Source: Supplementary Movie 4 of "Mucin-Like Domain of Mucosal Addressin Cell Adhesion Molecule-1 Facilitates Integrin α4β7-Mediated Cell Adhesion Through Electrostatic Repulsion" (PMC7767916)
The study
The authors use a flow chamber to test how the mucin-like domain of MAdCAM-1, a gut vessel adhesion molecule, and negative surface charge bear on adhesion of cells carrying its receptor, integrin α4β7.

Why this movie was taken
It is an antibody control in a set of five movies comparing surfaces with MAdCAM-1, heparan sulfate (HS) or both. Human 293T cells stably expressing α4β7, pre-treated with the α4β7 blocking antibody Act-1 (10 µg/ml, 10 min, 37°C), are infused in 1 mM Ca2+/Mg2+ over a dish coated with MAdCAM-1 extracellular domain (25 µg/ml), without HS. Single panel, greyscale; no fluorescent marker is mentioned and the imaging mode is not stated. Methods protocol: 30 s at 0.3 dyn/cm2, 10 s at 0.4, then 10 s steps doubling from 1 to 32 dyn/cm2. How the movie maps onto these steps, its frame interval, playback speed and scale are not given.

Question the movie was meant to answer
How do antibody-treated cells behave on the MAdCAM-1 surface under flow: do any roll, stick firmly or pass by?

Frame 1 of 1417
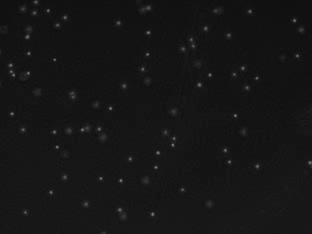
The system is a stripped-down version of lymphocyte homing to the gut. Lymphocytes in gut venules are known to use integrin α4β7 to grip MAdCAM-1 on the vessel wall. Short-lived bonds let a cell roll, while higher-affinity, longer-lived bonds hold it still against the flow. Here 293T cells carry the α4β7, and the floor carries only the MAdCAM-1 extracellular domain, without heparan sulfate. Act-1 has been bound to the integrin beforehand to block its ligand-binding function, so the cells should reach the surface but fail to form the specific bond. Any cell that still rolls or sticks would point to incomplete blockade or integrin-independent attachment.

At this moment several dozen cells are in the field, mostly single and rounded with a few close pairs, and none shows obvious spreading. The cells appear to lie at different heights: many are compact, sharp points, while others are broad, faint discs, probably out of focus. That suits a suspension in which some cells have settled near the floor and others are still above it. No cell is drawn out into a streak, so none moved far during the exposure, but slow drift, rolling and arrest look alike in one frame. Being near MAdCAM-1 is not yet evidence of binding; displacement under flow will tell.

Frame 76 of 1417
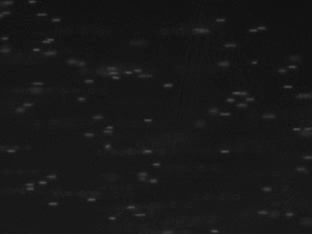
Fluid drag is now carrying the Act-1-treated cells over MAdCAM-1, and the integrin is giving almost all of them no visible hold. The whole population starts from rest, drifts in one direction and speeds up over roughly 45 frames to a steady pace, so that round cells become short streaks aligned with the flow, each lengthened by travel during the exposure. The opening distribution therefore reflects settling rather than binding. Some faint, out-of-focus cells leave longer smears, probably because they ride higher in the stream, where fluid moves faster.

No cell is held firmly, but one behaves differently. It enters upstream and lags while its neighbours accelerate, keeping a compact outline and advancing unevenly at about a fifth of their pace, and it almost halts shortly before the end of this interval. Mere closeness to the wall would slow a cell smoothly and much less, so this stop-and-go travel is probably a transient tether or slow rolling, through a few unblocked α4β7 integrins or a nonspecific contact. It is a rare exception: passing by is the dominant behaviour, as expected if Act-1 blocks ligand binding.

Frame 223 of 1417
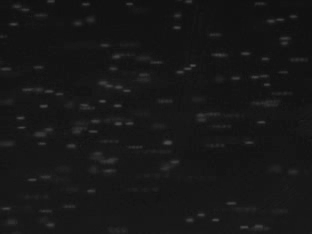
Flow keeps delivering Act-1-treated cells to the MAdCAM-1 floor and carrying them off again, and the surface retains none of them. The one cell that had been lagging lets go at the start of this interval: after nearly halting, it accelerates within a few frames to its neighbours' pace, turns fainter and broader as if lifted away from the floor, and leaves the field downstream. Its hold was therefore brief and reversible, as for a weak tether, although one event cannot say whether α4β7 or a nonspecific contact made it. No other cell shows the same pause, and none holds one position through the interval.

The sharp cells keep one steady pace, covering about a fifteenth of the field every three frames, so shear is constant and probably still at the initial low step. Longer, fainter or beaded tracks mark faster cells, probably higher in the stream; the beads may be one cell's successive positions blended together, so they should not be counted as separate cells.

Slower cells are probably near enough to the wall to sample MAdCAM-1, yet do not accumulate there, as expected if Act-1 blocks α4β7. Contacts lasting only a few frames could still escape notice.

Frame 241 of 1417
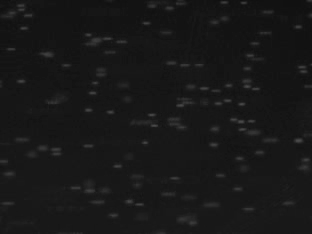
Act-1-treated cells keep crossing the MAdCAM-1 floor without gripping it, and over this shorter interval, individual cells can be followed. One bright, in-focus cell travels about two-fifths of the field, and several neighbours cover nearly the same distance along the flow. Their small changes in step are shared, which points to frame timing or the flow itself; bonds forming and breaking would make each cell lurch independently. I see no traced cell stop.

Speeds still differ. One small, compact cell advances at roughly two-thirds of its neighbours' pace, yet it drifts with no pause. That probably reflects a position closer to the wall, where fluid moves more slowly; continuous motion makes repeated tethering less likely, though a scale and shear rate would be needed to exclude fast rolling. Fainter cells overtake others, probably in higher layers.

This strengthens the picture of near-wall cells sliding past with α4β7 effectively blocked, at least at this early, apparently constant shear.

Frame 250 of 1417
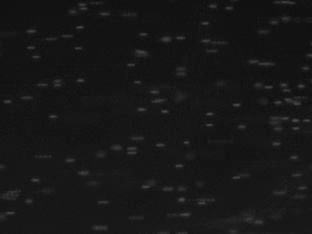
Act-1-treated cells still slide over MAdCAM-1 without catching on it, and every cell I can follow keeps moving downstream. Two small, compact cells are the slowest: each covers about an eighth to a seventh of the field's width, two-thirds of the distance covered by most sharp neighbours, which cross about a fifth. Faster streaks cover about a quarter or more. The slow pair advances without a visible pause, in steps as even as those of the population. That favours slow flow near the wall over repeated tethering, though very brief contacts between frames would be missed.

Speeds look graded here, without a distinct class of much slower cells like those expected from rolling, so α4β7 appears effectively blocked at this shear. Faster cells draw level with slower ones and some overlap, yet neither stops, so encounters are not seeding attachment here.

One earlier reading needs softening: some faint, broad cells only keep pace with sharp ones, so blur alone does not show that a cell rides higher.

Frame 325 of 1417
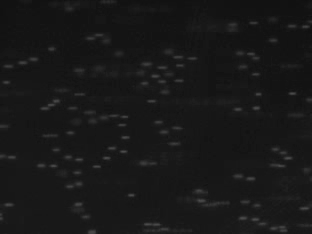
Flow still sets the pace of the Act-1-treated cells, and the MAdCAM-1 floor retains none that I can follow. The clearest evidence is a loose cohort that enters upstream and crosses most of the field, including a close pair that stays side by side. It covers roughly a third of the field width at each of two successive looks, with little change in spacing. A later cohort travels a similar distance in similar order. If α4β7 bonds were forming intermittently, individual cells should lag and break up these formations. Some compact cells move more slowly, covering about a fifth to a quarter of the field, but none is seen to stop.

The cells now arrive in groups with emptier gaps between them. Because the groups are in transit, this is not accumulation on MAdCAM-1; it probably reflects uneven delivery or hydrodynamic interactions, and gaps between most members argue against firm aggregates. In-focus streaks have not clearly lengthened, so I see no obvious shear step yet.

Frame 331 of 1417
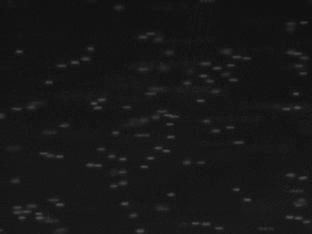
Shear keeps moving the Act-1-treated cells across MAdCAM-1, and small differences in speed now reshuffle neighbours without any cell catching. Most sharp cells advance by about a seventh to a sixth of the field width, the slowest by about an eighth. Faster, longer streaks cover up to nearly a third. In a tight upstream trio, the rear cell overtakes the middle one; elsewhere, a row of three closes on a slower cell ahead. The slow cells lag steadily, and their uneven steps are shared with their neighbours, which suits small differences in height above the wall better than intermittent α4β7 bonds.

A longer, fainter streak draws level with a compact cell and passes it; neither stops. Another loose group enters upstream and keeps moving, supporting uneven delivery over accumulation. My earlier picture of formations holding their order was a little too rigid: they shear slowly, but no member drops out to roll or arrest.

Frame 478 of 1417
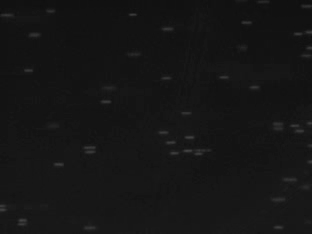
Flow now pushes the Act-1-treated cells faster over MAdCAM-1, and the floor still holds none. About three-fifths of the way through this interval, near frame 422, the whole population abruptly gains about a third in speed and keeps it, while its streaks lengthen modestly. A shared, sudden and sustained change means higher flow, and a rise of this size matches the protocol's step from 0.3 to 0.4 dyn/cm2. The cells respond as passive tracers: their speed scales with shear, with no sign of adhesive bonds holding some of them back.

The population meanwhile thins to about half, with few faint, out-of-focus cells left. Fewer cells are probably arriving, so this need not mean detachment. It is a useful test, though: if α4β7 had been capturing cells, stationary ones should stand out as the moving crowd clears, and no position stays occupied. The slowest cells that can be followed before the step keep roughly two-thirds of the common pace without pausing. Several pairs now travel abreast; these could be loosely joined cells or chance neighbours. Contacts lasting only a few frames remain possible.

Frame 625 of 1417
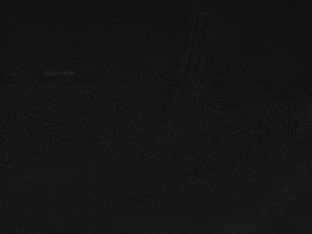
The Act-1-treated cells have been swept from the MAdCAM-1 floor by a strong rise in flow, leaving no cell bound. For a little over half of this interval, small groups keep crossing as short, bright streaks at the faster pace set by the previous step. Then, near frame 563, every visible streak becomes roughly three times longer and much fainter, as each cell's light is spread along a longer path, and cells travel about three times as far between frames. Such an abrupt, shared change means higher shear, almost certainly the step from 0.4 to 1 dyn/cm2. The timing agrees: the first step lasted about 420 frames and the second about 140, the 3:1 ratio of the protocol's 30 s and 10 s stages, which implies about 14 frames per second.

Cell numbers then fall from about twenty to a few and finally to one streak, still moving. The near-wall supply has probably been washed out, with few settled cells left upstream. Very fast cells may be too faint to see, but an arrested cell would stay compact and bright, and none does. The near-empty field is the clearest evidence yet that no firm adhesion built up here, as expected if Act-1 blocks α4β7.

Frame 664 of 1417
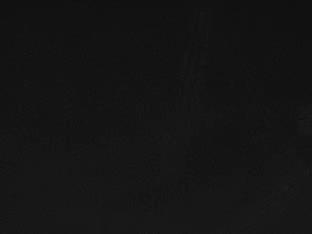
The last groups of Act-1-treated cells cross the MAdCAM-1 floor without being held, and by the end no cell can be made out. My last note made the washout sound almost complete, but cells still arrive in a small flurry: about nine enter upstream after the single cell seen last time, with up to five in view together, and all sweep through. Two of them travel abreast as a close pair. The first cell covers about two-thirds of the field in six frames, and several that follow move faster and leave longer streaks. Some of the faster ones are also faint and broad, so they probably ride higher in the stream; with so few cells, their speeds alone cannot exclude a small change in flow.

None lingers or leaves a compact, bright cell behind. The absence of residue again argues against firm adhesion, as expected if α4β7 is blocked. With almost no cells left near the wall, however, the emptying field now adds little about rolling or brief tethering.

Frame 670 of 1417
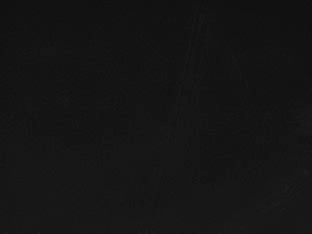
The MAdCAM-1 floor stays bare over this short interval: no Act-1-treated cell can be made out, either held in place or passing through. The faint, broad marks that persist look nothing like the compact, bright cells seen earlier, so they are probably background from the dish or optics, and the remaining flicker is no larger than compression noise.

Nothing is left on the surface for rising shear to pull off, so the lack of firmly bound cells comes from the earlier failure to attach, as expected if Act-1 blocks α4β7. The empty field therefore says nothing new about bond strength at this shear. It cannot show that the stream itself is free of cells, because a fast cell high above the wall could be smeared too thinly to see.

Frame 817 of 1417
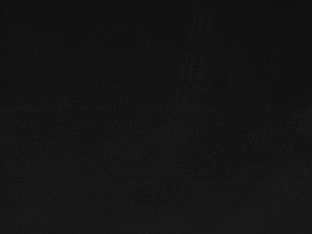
The stream still carries an occasional Act-1-treated cell over MAdCAM-1, while the floor itself stays bare. Early in the interval at least two cells sweep through as clear streaks; one is as short as those after the last shear rise, so shear had not yet changed. From about frame 709 the streaks become about twice as long and fainter, and near frame 742 a very faint, straight band runs along the flow axis for at least a third of the field and is gone at the next look. Fainter bands follow at intervals, including one now at the edge of the field. A band this long would be one cell's path during a single exposure.

The doubling suggests that shear has stepped up again, probably from 1 to 2 dyn/cm2, and it comes about 140 frames after the previous rise, as the 10 s stages would predict. With so few tracers, cells riding high in the stream could contribute. An empty-looking field therefore need not mean a cell-free stream. No compact, bright cell is left behind, so there is no firm arrest, but such rare, fast passages test the α4β7 blockade only weakly.

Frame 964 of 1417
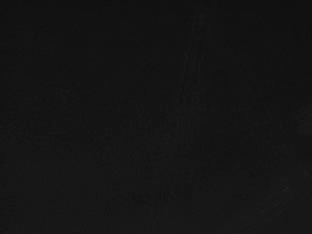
The MAdCAM-1 floor remains bare, and no Act-1-treated cell is held on it. The stream is probably not quite empty: very faint, straight bands along the flow axis appear now and then, for example near frames 832, 889 and 937, each confined to its moment. They span a large part of the field, so they are probably single cells moving too fast to image as bodies, but they are barely above the background and cannot be counted reliably. The marks that do persist keep the same place and faintness, so they fit the dish or optical background better than attached cells.

With so few and such faint tracers, any further shear step cannot be read here. The blockade is also barely being tested, because few if any α4β7 cells are near enough to the wall to bind. The case that Act-1 prevents attachment still rests on the earlier low-shear period, when many cells crossed close to the surface and none was retained.

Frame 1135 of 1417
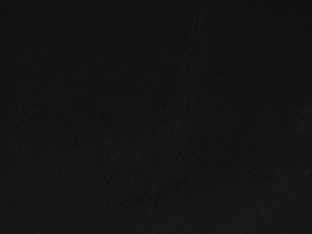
The MAdCAM-1 floor stays empty, and the system does not visibly change: I find no Act-1-treated cell attached to it and no convincing track of one passing over. The faint marks that remain keep their places throughout, apart from flicker at compression level, so they still fit background better than cells.

This stretch does add one modest point. Any cell that had caught on MAdCAM-1, even late and from the thin remaining supply, should have stayed as a compact, bright body, and none appears. That is weak support for the α4β7 blockade, because few cells are probably reaching the wall and higher shear, if the protocol is still stepping up, would itself shorten contact and disfavour new capture. An empty floor here would therefore be expected with or without Act-1 once the cell supply has run out, and only the comparison with untreated cells, which this movie does not include, can assign the lack of adhesion to the antibody.

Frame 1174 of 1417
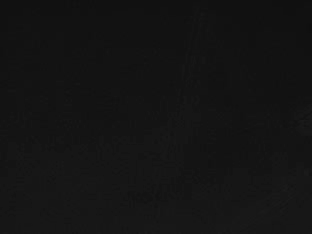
The MAdCAM-1 floor does not visibly change: no Act-1-treated cell is attached, and none can be seen arriving, rolling or streaking past. The faint marks that persist stay where they were, with only compression-level flicker, so they still fit background from the dish or optics.

Shear may still be stepping up, but with no bound cell to resist it and no moving cell to trace it, neither bond strength nor flow speed can be read here. The continued emptiness fits a near-wall supply that ran out earlier, and it leaves the conclusion unchanged. These cells failed to attach while they were plentiful and slow, as expected if Act-1 occupies α4β7, and the bare floor now adds no independent test of that block.

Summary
In gut venules, integrin α4β7 is known to bind MAdCAM-1. Brief bonds let cells roll, and longer-lived bonds arrest them against shear. Here Act-1 was bound to α4β7 on 293T cells before they met a MAdCAM-1 floor without heparan sulfate.

At frame 1, rounded cells lay at different heights, some probably settled. Flow then rose from rest to a steady pace by about frame 46. One cell lagged at about a fifth of its neighbours' speed, almost halted around frames 67–73, then let go and left. Through frame 421, many other cells crossed continuously at graded speeds, the slowest sharp ones at about two-thirds of the common pace, and none was retained.

Near frame 422 all cells sped up by about a third, and near frame 563 about threefold more, matching the steps to 0.4 and 1 dyn/cm2. These stages last about 420 and 140 frames, like the protocol's 30 s and 10 s, so the movie runs at about 14 frames per second. Numbers had halved by frame 478, and after the second step the field emptied. A flurry of about nine cells still crossed between frames 625 and 664. Streaks about twice as long from frame 709 fit the step to 2 dyn/cm2, and faint bands up to about frame 940 were probably very fast cells. The floor then stayed bare until about frame 1405, when three cells appeared and slowed to a crawl. That is about 100 s in, when the protocol ends, so it probably shows flow stopping, not capture.

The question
Antibody-treated cells pass by. I saw no firm arrest. One transient tether or slow roll lasted about 4 s (roughly frames 19–76); no other cell with such sustained slowing was found up to about frame 600. The movie answers firm adhesion clearly, because no compact, bright cell remained after the crowd cleared (frames 478, 625 and 664). It answers rolling nearly as well at 0.3 dyn/cm2, where followed cells drift evenly, but contacts lasting a few frames could be missed. After about frame 664, few cells reached the wall, so the empty floor adds little.

The companion movies supply the controls this one lacks. With control IgG on the same MAdCAM-1 coating, cells accumulate until about 40 are held at a time, and many stay at high shear. On HS alone, or with Act-1 on HS plus MAdCAM-1, essentially none is held once flow starts. The comparison supports Act-1 as the reason cells fail to attach.

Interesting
1. Several close pairs travel side by side across the flow (frames 250, 325, 478, 649). They could be incompletely separated cells, doublets or chance neighbours. Act-1 is presumably bivalent and might also bridge α4β7 on two cells, but similar pairs occur in the IgG and HS companion movies, which argues against bridging as the main cause. Compare pair frequency across treatments, including Act-1 Fab fragments.

2. Cells that had probably settled before flow all left once it began (frames 1–76 and 223). Other 293T adhesion receptors evidently gave no lasting hold during this contact. I am fairly sure of the release, less sure that cells touched the floor. Image their height, then vary settling time and coating.

3. Near-wall cells differ modestly in speed (frames 241–331), most likely through height. The one tethered cell is an outlier and may mark incomplete blockade or a nonspecific contact. In α4β7-bearing RPMI 8226 cells, antibodies against one partner only about halved adhesion to MAdCAM-1, and tethers lived longest near 0.3 dyn/cm2 [PMC10670920], the shear used here. Count such events at high frame rate on blank and MAdCAM-1 floors, with and without calcium and magnesium and at higher Act-1 doses.

